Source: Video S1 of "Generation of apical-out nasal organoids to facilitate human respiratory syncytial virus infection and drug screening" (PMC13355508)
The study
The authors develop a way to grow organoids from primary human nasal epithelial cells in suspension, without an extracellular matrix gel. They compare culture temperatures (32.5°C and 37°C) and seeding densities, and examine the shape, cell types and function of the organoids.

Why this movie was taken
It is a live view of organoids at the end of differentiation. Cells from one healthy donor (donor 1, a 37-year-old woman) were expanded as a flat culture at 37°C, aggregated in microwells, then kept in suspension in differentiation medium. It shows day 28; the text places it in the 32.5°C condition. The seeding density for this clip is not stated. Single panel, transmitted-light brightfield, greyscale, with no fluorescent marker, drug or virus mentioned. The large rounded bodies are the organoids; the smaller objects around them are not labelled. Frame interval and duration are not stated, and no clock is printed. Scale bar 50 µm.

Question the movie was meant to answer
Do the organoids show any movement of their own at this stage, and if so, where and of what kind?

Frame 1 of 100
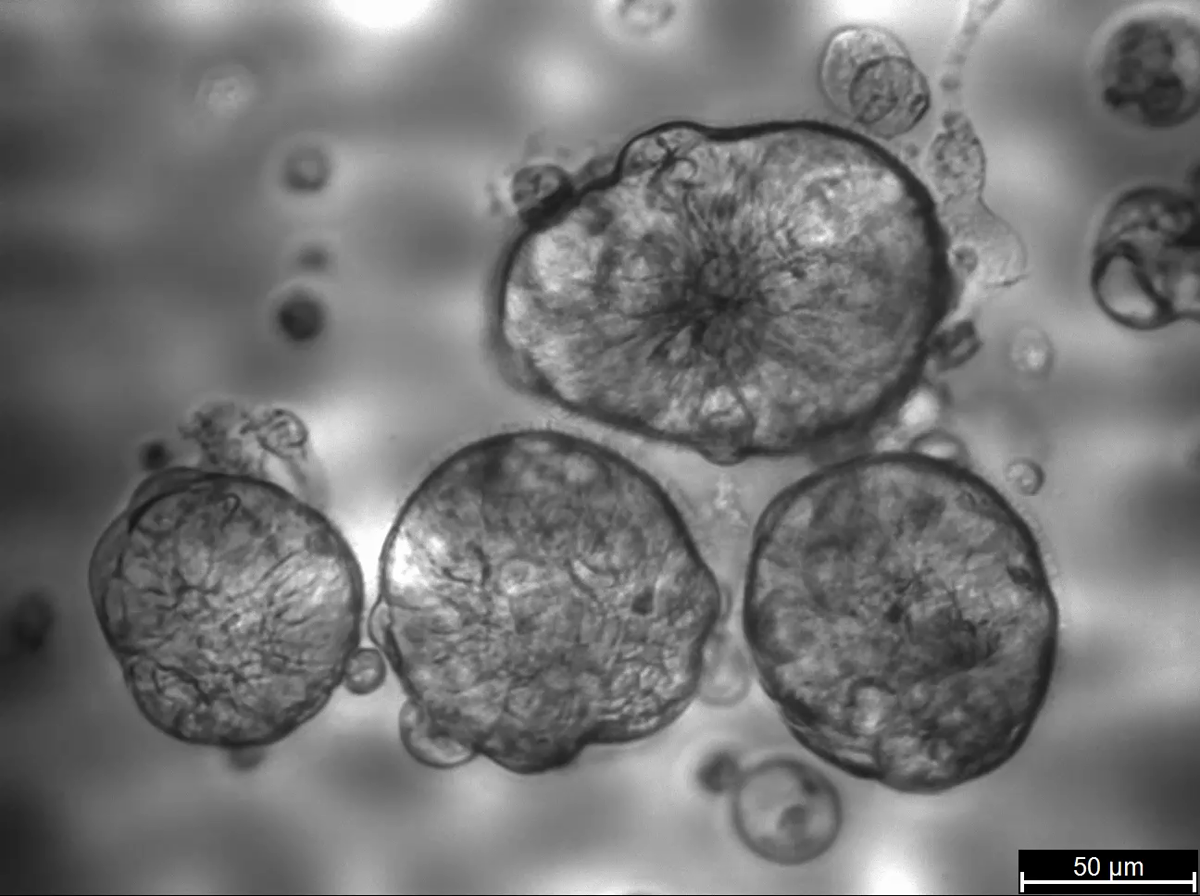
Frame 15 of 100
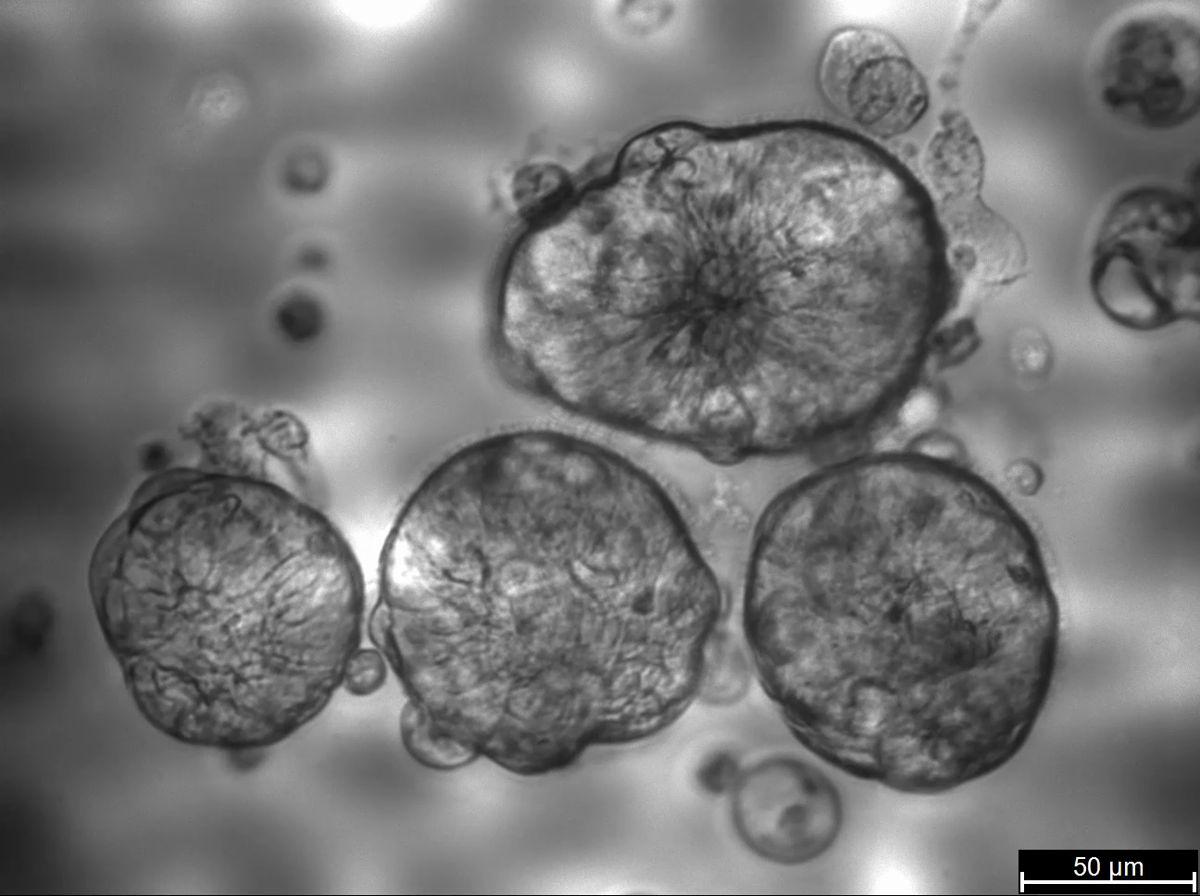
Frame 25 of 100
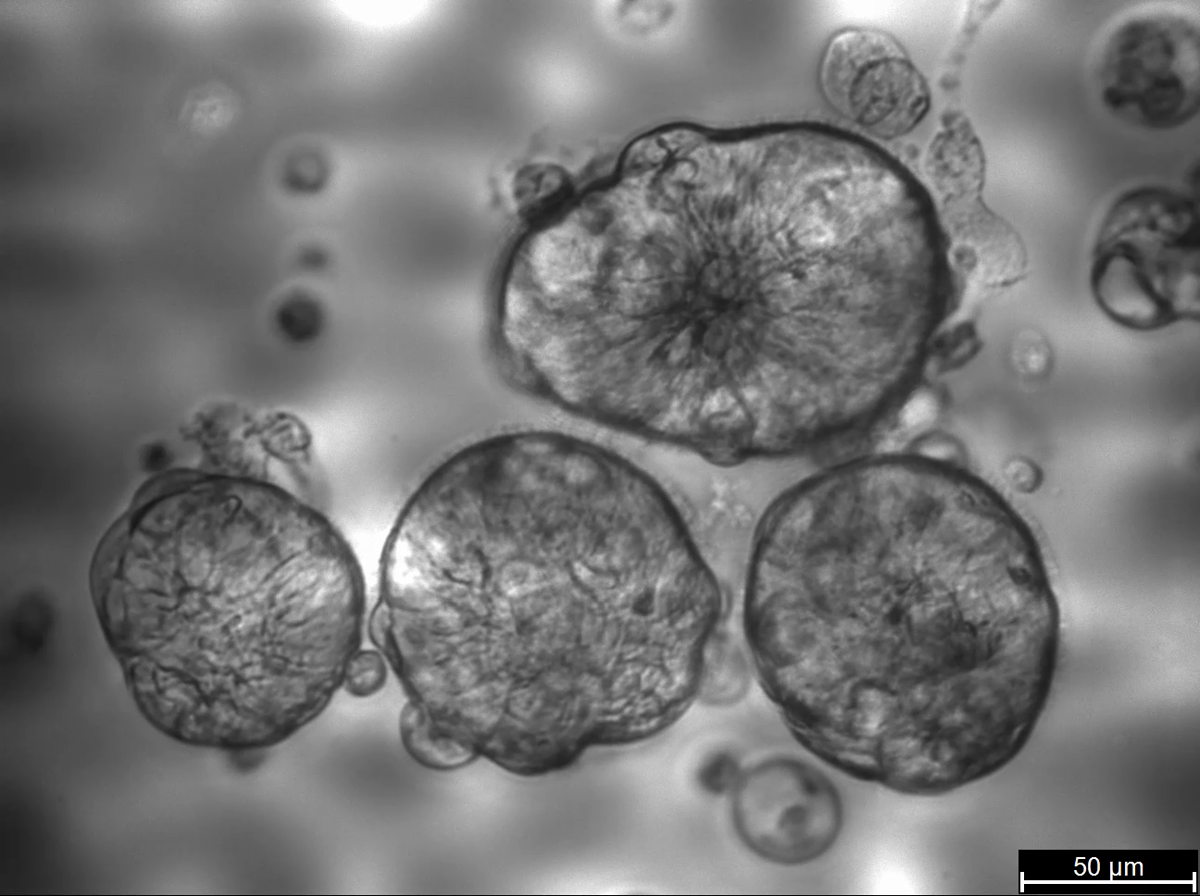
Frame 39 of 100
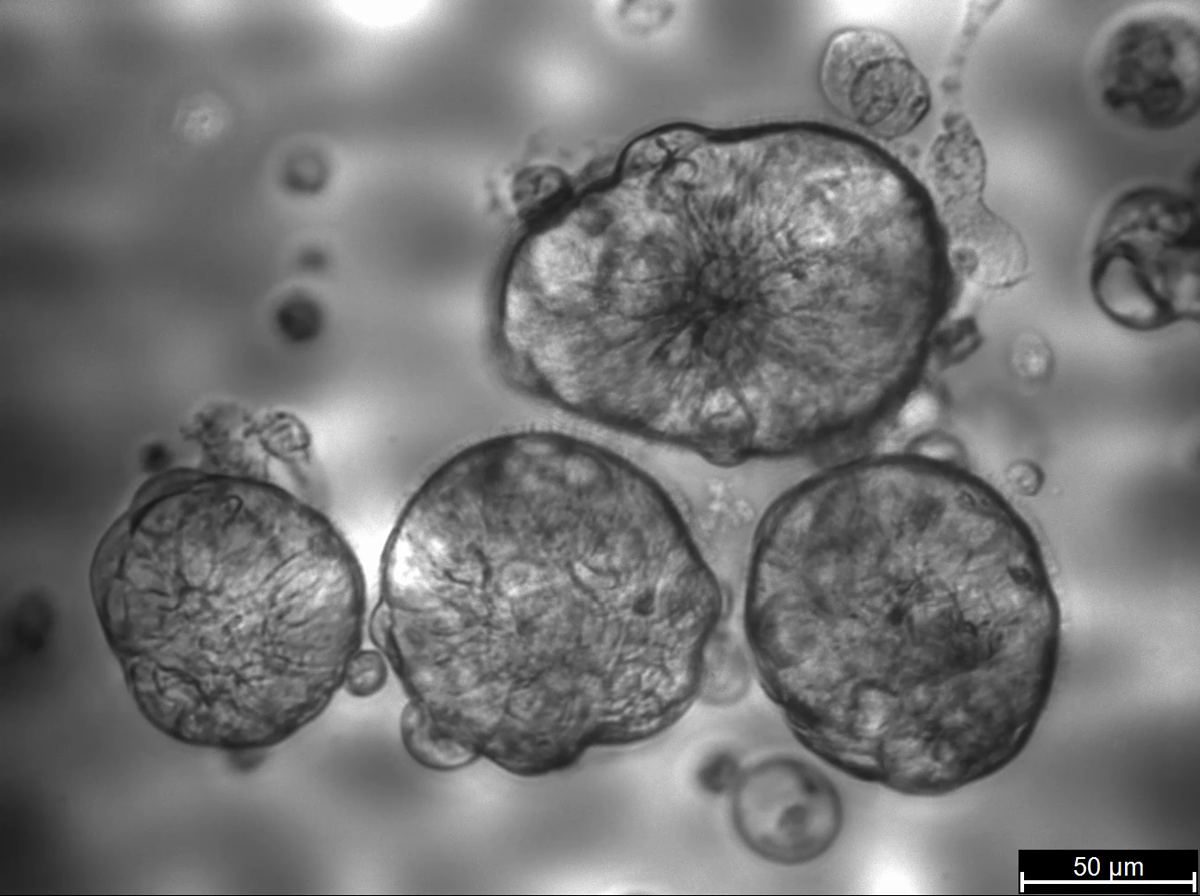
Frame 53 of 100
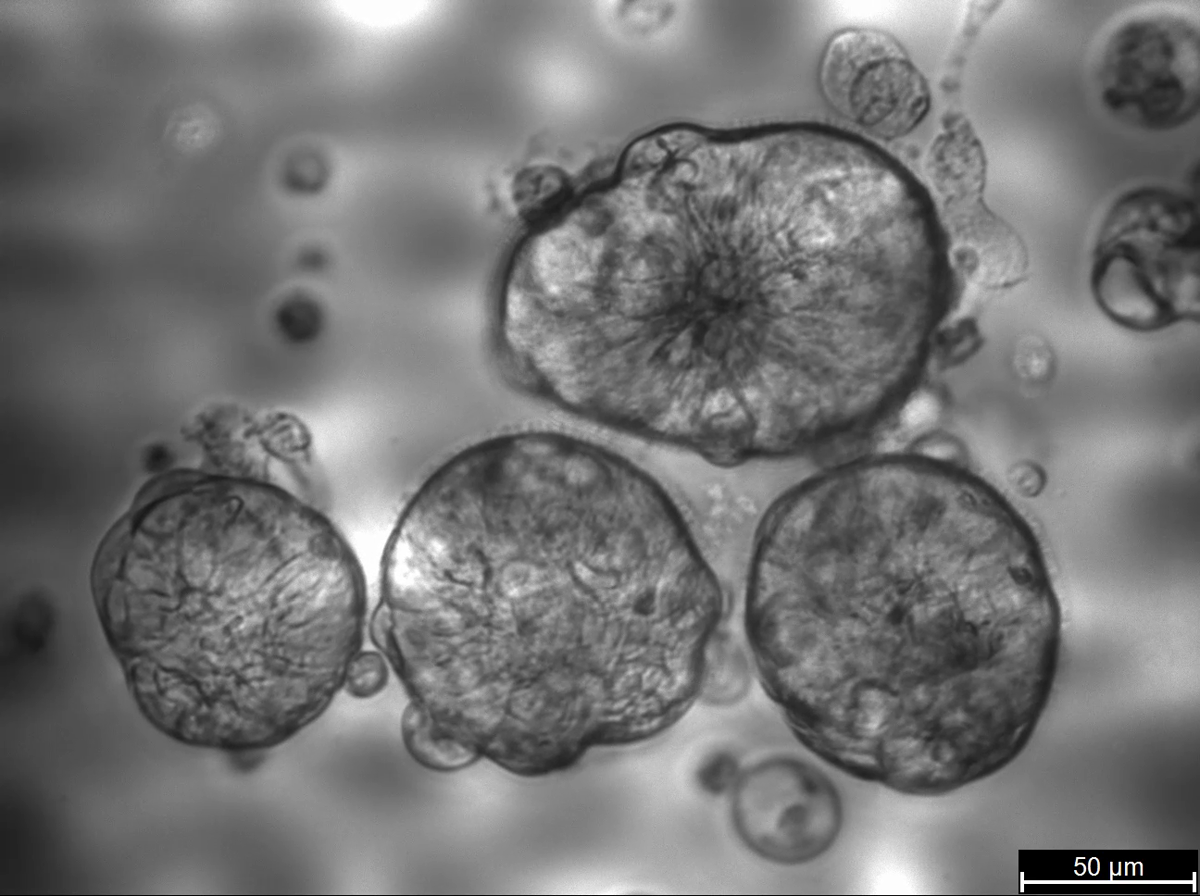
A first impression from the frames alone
Different surfaces show different apparent beat rhythms. Seen (measured in the notes): the fringe pattern nearly returns every second distinct picture on the middle organoid's flanks, but about every three to four on part of the right-hand one; open medium, a hollow sphere and the largest organoid's dense centre show neither. Inference: surfaces in the same dish and temperature beat at different rates, perhaps because cilia differ in maturity or mucus load. Sampling is coarse, so these are aliased rhythms: a small true difference could look large, and it is not known which beats faster.

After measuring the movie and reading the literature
Organoid surfaces flicker at different apparent rates
In one video of four human nasal organoids, some surface patches flicker at different apparent rates, but most of the surface shows no clear rhythm, the filming is too slow to give true beat rates, and such patchiness is already known in other ciliated tissues.

What cannot be tested comes first: the clip is 50 distinct pictures, each stored twice, with unknown timing. True beat rates, and which patch is faster, are out of reach, and no second organoid movie exists.

Within that limit, the four organoids do not flicker alike. On the left one, 117 of 124 significantly rhythmic blocks lie at 0.26-0.32 cycles per picture; on the largest, 0 of 119 lie below 0.32 and 86 lie at 0.44 or above. Rhythm is the exception: 388 of 4,869 active blocks, 8%, against 49 expected by chance.

The first reader's claim is half confirmed. The middle organoid's flanks do return every second picture (0.48-0.50). The slower return on the right organoid appears when a whole rim sector is pooled (0.33), but 0 of that organoid's 11 significant fringe blocks fall there, and its two halves disagree with the whole. Its opposite flank beats like the middle organoid, at 0.50. So rates, if they differ, differ by patch.

The left organoid's rhythm is the whole body rocking with its attached raft: removing body motion removes the fringe peak, and only its rotation peak survives, marginally, correction for 24 tests. Cilia as the driver are inferred, not seen.

Artefacts are only partly excluded. Compression has a 6-picture cycle whose harmonics include 1/2 and 1/3, and the fold test is raised just where peaks sit there; it cannot separate codec from cilia. Medium shows no two-picture fold, the 0.28-0.30 and 0.45-0.48 peaks are not harmonics, and the alternation is visible. Translations are shared between bodies (up to 0.86), rotations are not; peaks on the middle, right and largest organoids survive removal of body motion.

Of three other movies, S4 shows clear patches of different rate (11 patches, 0.15-0.27), S3 is equivocal because its rates lie near the filter edge, and S2, reported as not beating, is near chance (5 of 175 active blocks).

Unequal aliases under one clock imply unequal true rates, assuming steady beating and no harmonic; I give that about 70%. Maturity or mucus as a cause is untested.

The paper scores beating as present or absent and, in the passages and figures read, gives no frequency. Frequency patches are established in zebrafish, mapped in airway cultures, and motility differences between airway organoids are acknowledged. This is an ordinary, small new instance.

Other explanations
1. Video encoding. Duplicate pairs show larger residuals about every 12 frames, a 6-picture cycle with harmonics at 1/3 and 1/2. For: the 6-picture fold exceeds chance (0.12) exactly where peaks sit at 0.50 or 0.33: middle 315-330 deg 0.33, right 195-210 deg 0.26, right 328-348 deg 0.175; medium is slightly high too (0.135-0.147). A true 0.50 rhythm would do the same, so this test cannot separate them. Against: two-picture fold in medium is at chance (0.017-0.023, expected 0.02); 0.28, 0.30, 0.45, 0.48 are not harmonics; the left organoid is below chance (0.07); cilia alternate by eye. About 5% for the main contrast, about 25% as a contributor to the right 0.33 peak.
2. Stage, flow or body motion. For: it explains the left fringe (r 13.6 to 2.0); translations are shared (dx left-middle 0.69, middle-right 0.62; dy right-hollow sphere 0.86, right-largest 0.64). Against: rotations are weakly and variously correlated (-0.33 to 0.45); middle, right 195-210 and largest peaks survive removal of own-body motion (15.5 and 7.3; 27; 16). About 10% that the left contrast is non-ciliary rocking.
3. Harmonic. A fundamental of 0.28 or 0.72 folds its second harmonic to 0.44, near the right organoid's 0.42-0.45. Against: no 0.44 peak accompanies the left 0.28, and 0.50 does not fit. About 8%.
4. Chance. 388 blocks against 49 expected; under 2% for the main contrast, about 30% for the right 0.33 peak.
5. Fixed rate per organoid. Against: 0.43 and 0.50 on the right, 0.30 and 0.50 on the middle; but the middle 0.30 lies in the gap and may be contaminated by the left body.

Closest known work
Nearest: PMC9940908 (opened at passages), larval zebrafish nose and adult brain: beat frequency is heterogeneous and organised in stable 'frequency patches'. Same: patches of different rate on one ciliated surface. Differs: fish, properly sampled, one organ.
PMC10394421 (opened at passages): maps beat frequency per pixel in airway ALI cultures and reports scatter per field. Differs: flat culture.
PMC11714201 (opened at passages): airway organoids with outward cilia; differences in size, shape and cilia distribution give different types of motility, and an algorithm removes this when measuring beat frequency. Closest system; no map of rates across one organoid seen in the passages.
PMC5364668 (opened at passages): human nasal spheroids, beat frequency compared between patients and controls; within-spheroid variation not covered in the passage returned.
PMC9089294 (listing only): apical-out airway organoids; not opened.
Left as new: only the instance, patchy apparent rates in gel-free nasal organoids, n=4 organoids in one field.

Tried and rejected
First map was dominated by slow drift near 0.04 c/p; removed by high-pass. First flat-culture analysis piled up at the filter edge, and S2 then showed 175 significant blocks against 103 expected, 138 of them in the lowest bin; repeated with a lower cut and an activity threshold. S3 remains edge-limited. Alias resolution is impossible: duplicates add no time information and harmonics of f and 1-f fold alike. A drifting out-of-focus particle at upper left gives a narrow 0.11-0.14 peak and is not ciliary. Comparing S1 with S3/S4 rates was rejected: frame clocks unknown. The sector table was cut off by the output limit after the right organoid's 330-deg sector; the largest organoid's sectors were taken from a check.

